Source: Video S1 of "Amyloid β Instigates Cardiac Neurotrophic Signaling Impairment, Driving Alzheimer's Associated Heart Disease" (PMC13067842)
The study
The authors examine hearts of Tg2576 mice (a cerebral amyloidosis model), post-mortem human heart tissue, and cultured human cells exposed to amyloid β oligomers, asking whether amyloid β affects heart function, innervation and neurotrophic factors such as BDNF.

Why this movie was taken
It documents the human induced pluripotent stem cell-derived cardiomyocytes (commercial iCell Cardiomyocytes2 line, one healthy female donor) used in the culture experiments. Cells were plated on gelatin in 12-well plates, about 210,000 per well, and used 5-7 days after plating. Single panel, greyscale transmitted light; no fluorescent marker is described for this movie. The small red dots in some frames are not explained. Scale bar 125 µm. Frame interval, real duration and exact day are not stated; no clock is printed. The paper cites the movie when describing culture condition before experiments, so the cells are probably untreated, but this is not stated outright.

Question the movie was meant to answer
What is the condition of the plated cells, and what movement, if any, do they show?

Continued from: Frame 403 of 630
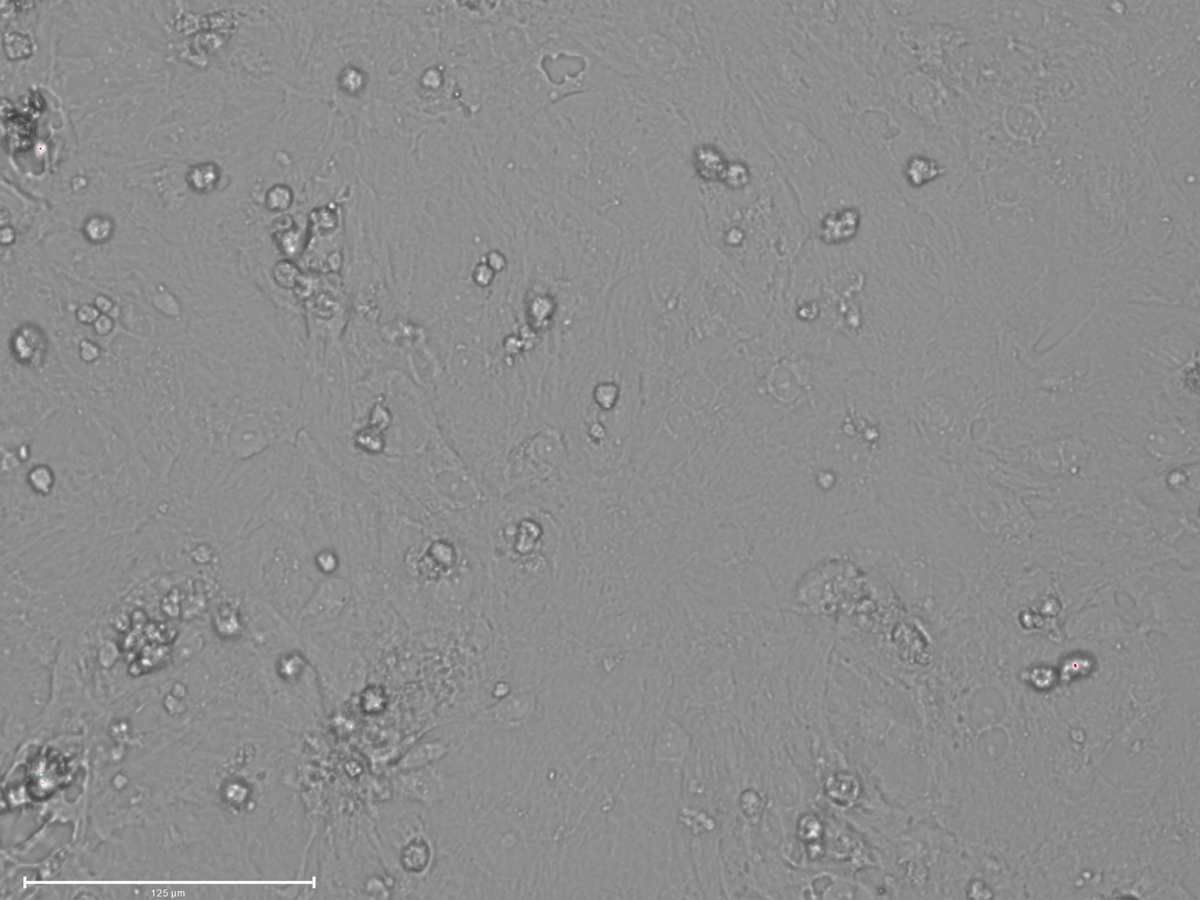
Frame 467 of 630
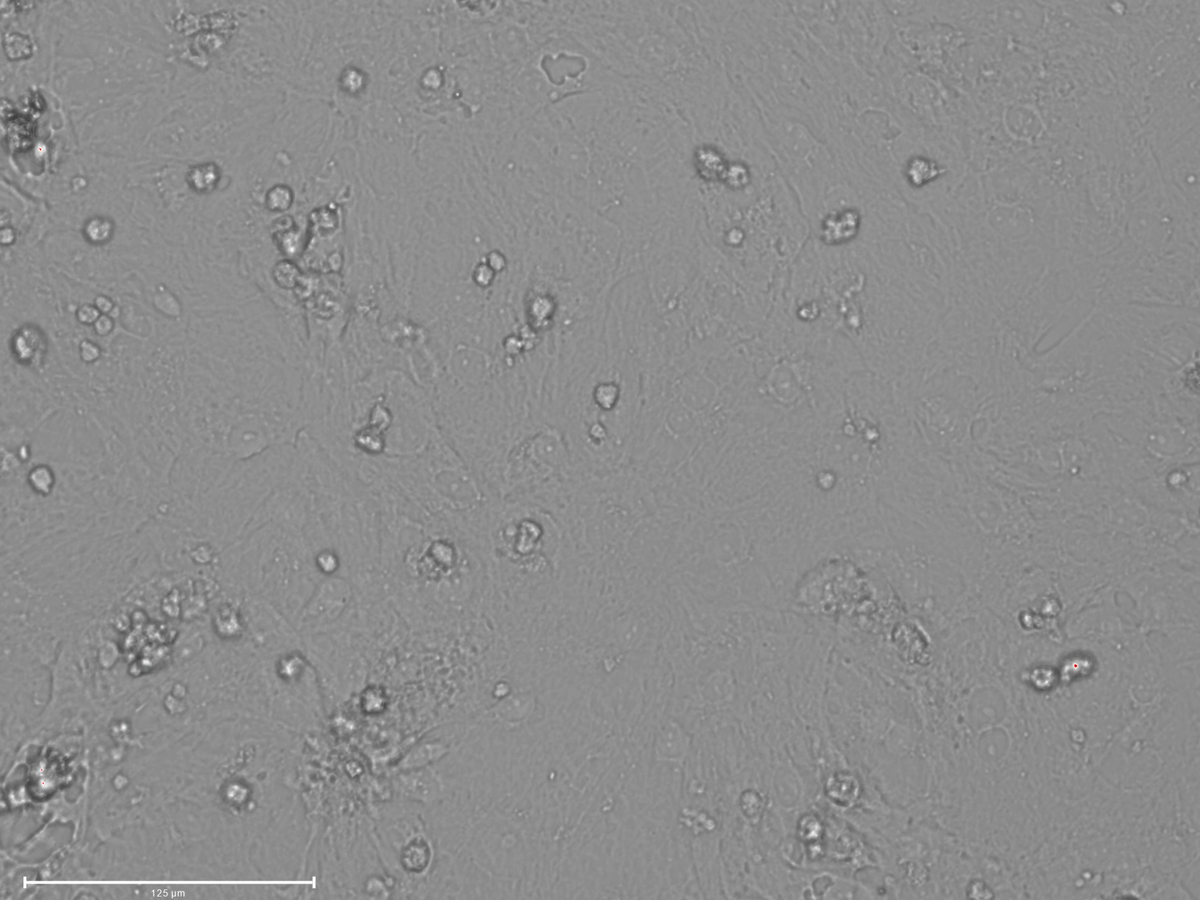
The cardiomyocyte sheet beats again about 60 frames after the last onset, and at full strength. It is relaxed at frames 414, 424 and 435, starts to shorten near 439, and holds its shortened state through the mid-450s. Contours sharpen away from the dark marginal clumps as before, and the doublet beside the lower clump is pulled about 3.3 µm, matching earlier beats. By 459 the release is under way, and by 467 most of the layer has relaxed, with the slow tail still to run. Every beat so far recruits the same regions by the same amount, which argues that the impulse captures the layer each time and that calcium release recovers fully between beats.

At this pace the muscle stays shortened for roughly a third of each cycle and still has time to clear calcium and reload its sarcoplasmic reticulum. The layer shows no new rounding, detachment or lasting contracture; the small offset of its bodies since frame 403 is shared across the field, as stage drift would be. Without a frame interval, its rate in beats per minute remains unknown.

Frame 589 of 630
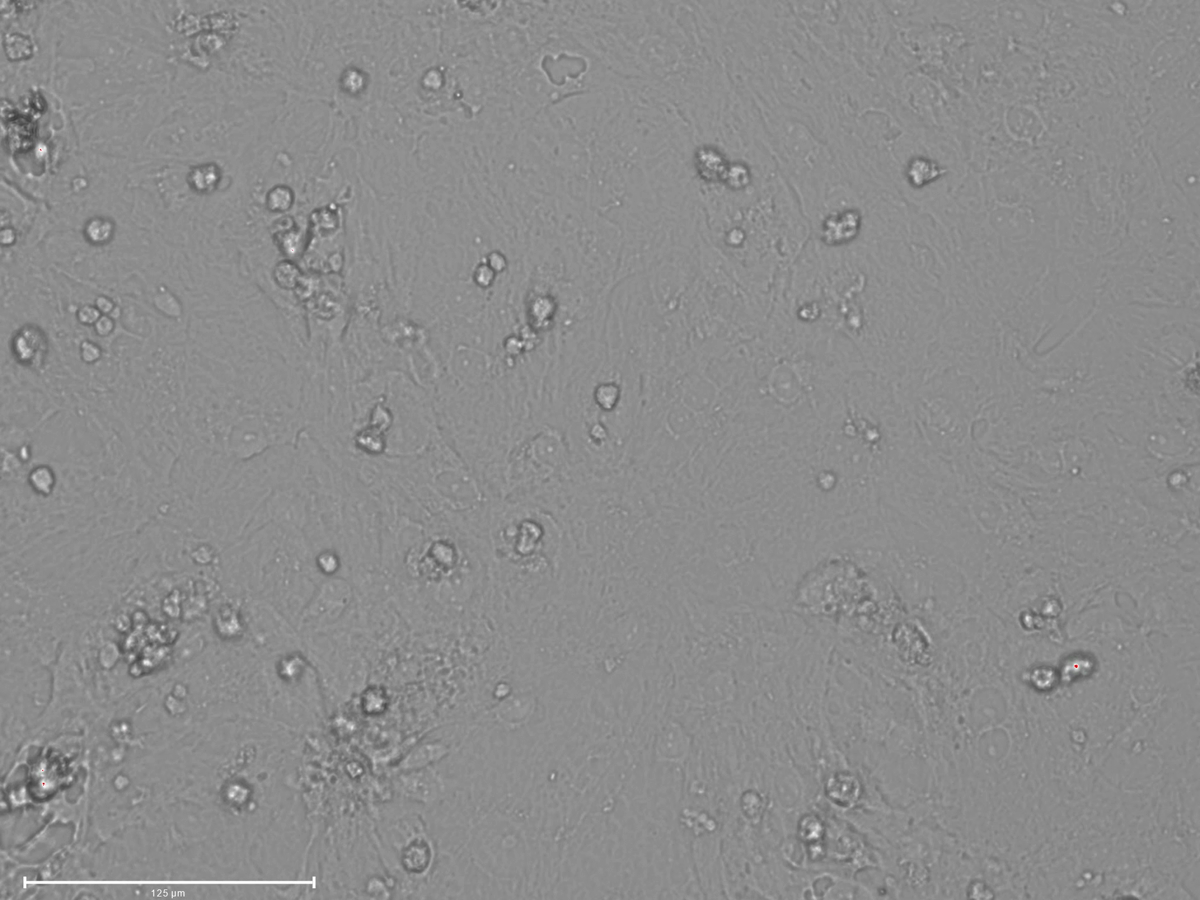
The cardiomyocyte sheet beats twice more on its 60-frame rhythm, near frames 500 and 560, with unchanged strength. It relaxes from the first by about 530, rests until about 557, is fully shortened by 569 and stays so until about 577, with contours sharpening away from the dark marginal clumps. The doublet beside the lower one is displaced about 3.2 µm in the first beat and 3.4 µm in the second. By 581 it is most of the way back. Such regular spacing makes a steady pacemaker within the coupled layer the likeliest driver.

At frame 589 the layer is about nine-tenths relaxed, and the doublet still lies about 0.4 µm from rest, the slow tail seen after every beat rather than contracture. The resting layer and its attached bodies otherwise keep their arrangement, so calcium cycling, energy supply and adhesion probably remain adequate. The culture is a cohesive, spontaneously contracting sheet, with scattered rounded bodies of unknown viability. The movie alone cannot show how amyloid β affects it.

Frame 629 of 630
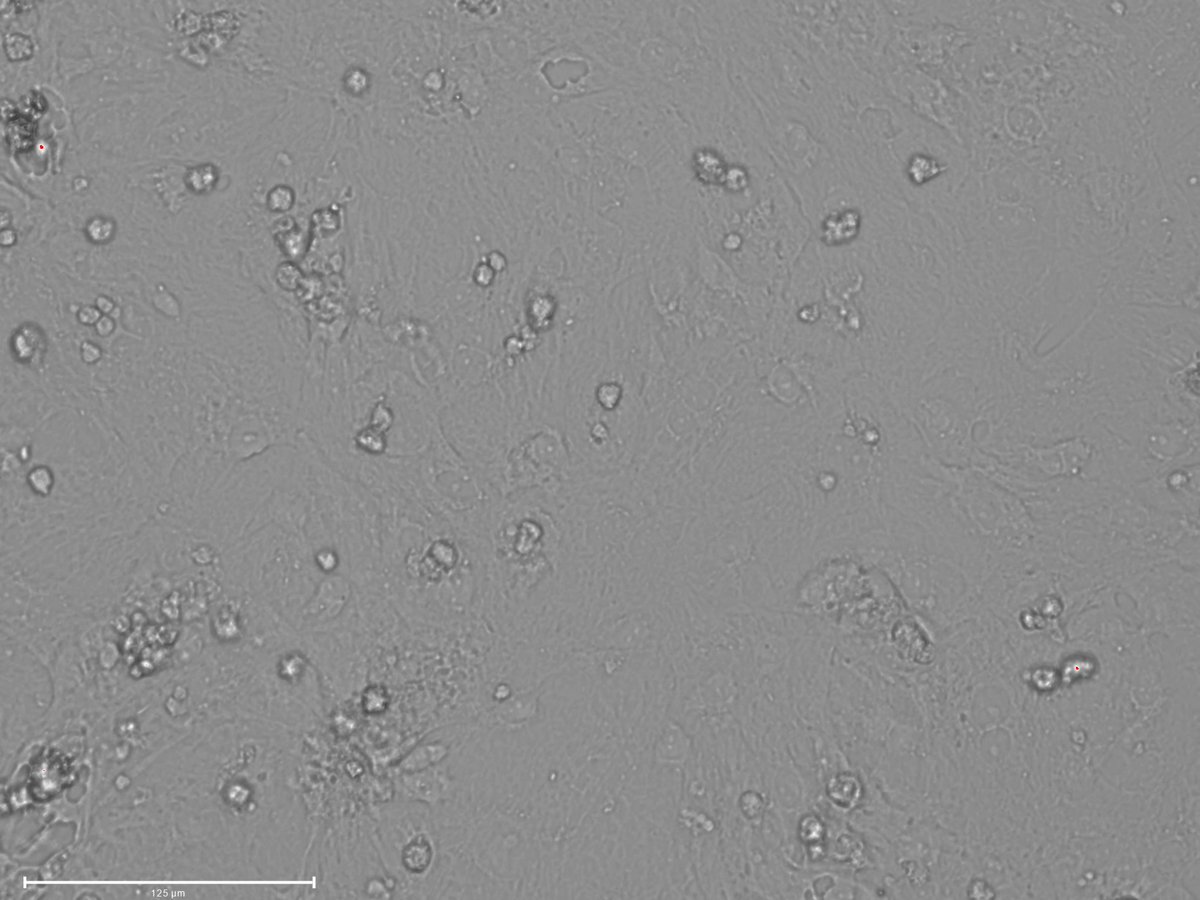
The sheet finishes relaxing, rests, and contracts again on schedule. The last faintly raised contours flatten over frames 590–602, the layer stays still through about 616, and the next beat starts near 619. By 629 contours have sharpened across much of it and beside the upper dark marginal clump. This onset follows the last by about 59 frames, keeping the rhythm.

The doublet beside the lower clump moves about 3.3 µm away from it, as it has in every earlier beat, where its peak displacement stays between about 3.2 and 3.5 µm. The muscle therefore shows no alternation of strong and weak contractions, a pattern that would have hinted at incomplete calcium reloading between beats or at cells following only every second impulse. Each impulse apparently finds the layer recovered.

The movie ends during contraction, so this relaxation is not seen. The sheet remains attached and contractile.

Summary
Human iPSC-derived cardiomyocytes form a thin, connected sheet that contracts and relaxes without visible detachment. In such cells, spontaneous depolarization normally triggers calcium release and actin-myosin shortening, gap junctions spread the impulse, and calcium removal permits relaxation. Here only the mechanics are recorded.

The sheet rests until about frame 20 and then beats eleven times, with onsets near frames 22, 80, 140, 200, 259, 318, 379, 440, 500, 560 and 619. The spacing averages 59.7 frames and varies by about one frame. Half of the shortening develops within a frame or two and 90% within about five; it stays above half for about 21 frames, a third of the cycle, then falls quickly and ends in a slow tail. The doublet beside the lower marginal clump moves about 3.2–3.5 µm in every beat, so strength is steady. The last beat is cut off by the movie's end.

Between frames 1 and 615 the whole field also slides by about 1.5 µm, almost uniformly, as stage drift would. With that removed, the resting layer matches its start: no lasting contracture, migration or new rounding is evident.

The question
The movie answers clearly that the cells move: they contract repeatedly and regularly across the field, at the same strength each time. Frames 20–61 show one complete cycle.

It answers condition only partly. The layer is nearly continuous, attached and mechanically working, with scattered rounded bodies of uncertain viability. Neither viability, purity, electrical maturity nor calcium handling is measured. Beats per minute cannot be calculated because the frame interval is unknown, and one field cannot represent every well. Without an amyloid β comparison, the movie shows a contractile culture, not a treatment effect.

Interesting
First, cells let go less uniformly than they start. Most of the field reaches half contraction within about three frames, but half release is spread over about six, and some bodies are pulled in a new direction as neighbours let go. Beside the upper clump, release comes about two frames later than the median, but other places are as late. In sheets of this line, contraction started at several sites while one electrical front crossed, and relaxation began near the centre (PMC7511828), so slow calcium removal need not be the cause; stiffness and the pull of neighbours are alternatives. The spread is fairly certain, its cause is not. Combined calcium imaging and traction-force microscopy would separate these.

Second, neither the doublet nor the field as a whole alternates between strong and weak beats. That argues against calcium alternans or 2:1 conduction large enough to change the pull in this layer. Confidence is high for motion, but small alternans in calcium alone would be missed; a calcium dye would test it.

Third, such regular spacing suggests one dominant pacemaker captures the layer. Confidence is moderate, because no directional sweep is visible: at the 0.2 m/s measured during pacing in sheets of this line (PMC7511828), an impulse crosses this field in a few milliseconds, and the pacemaker may lie outside it. Fast optical mapping over a wider area, with and without a gap-junction blocker, could locate the origin and test coupling.

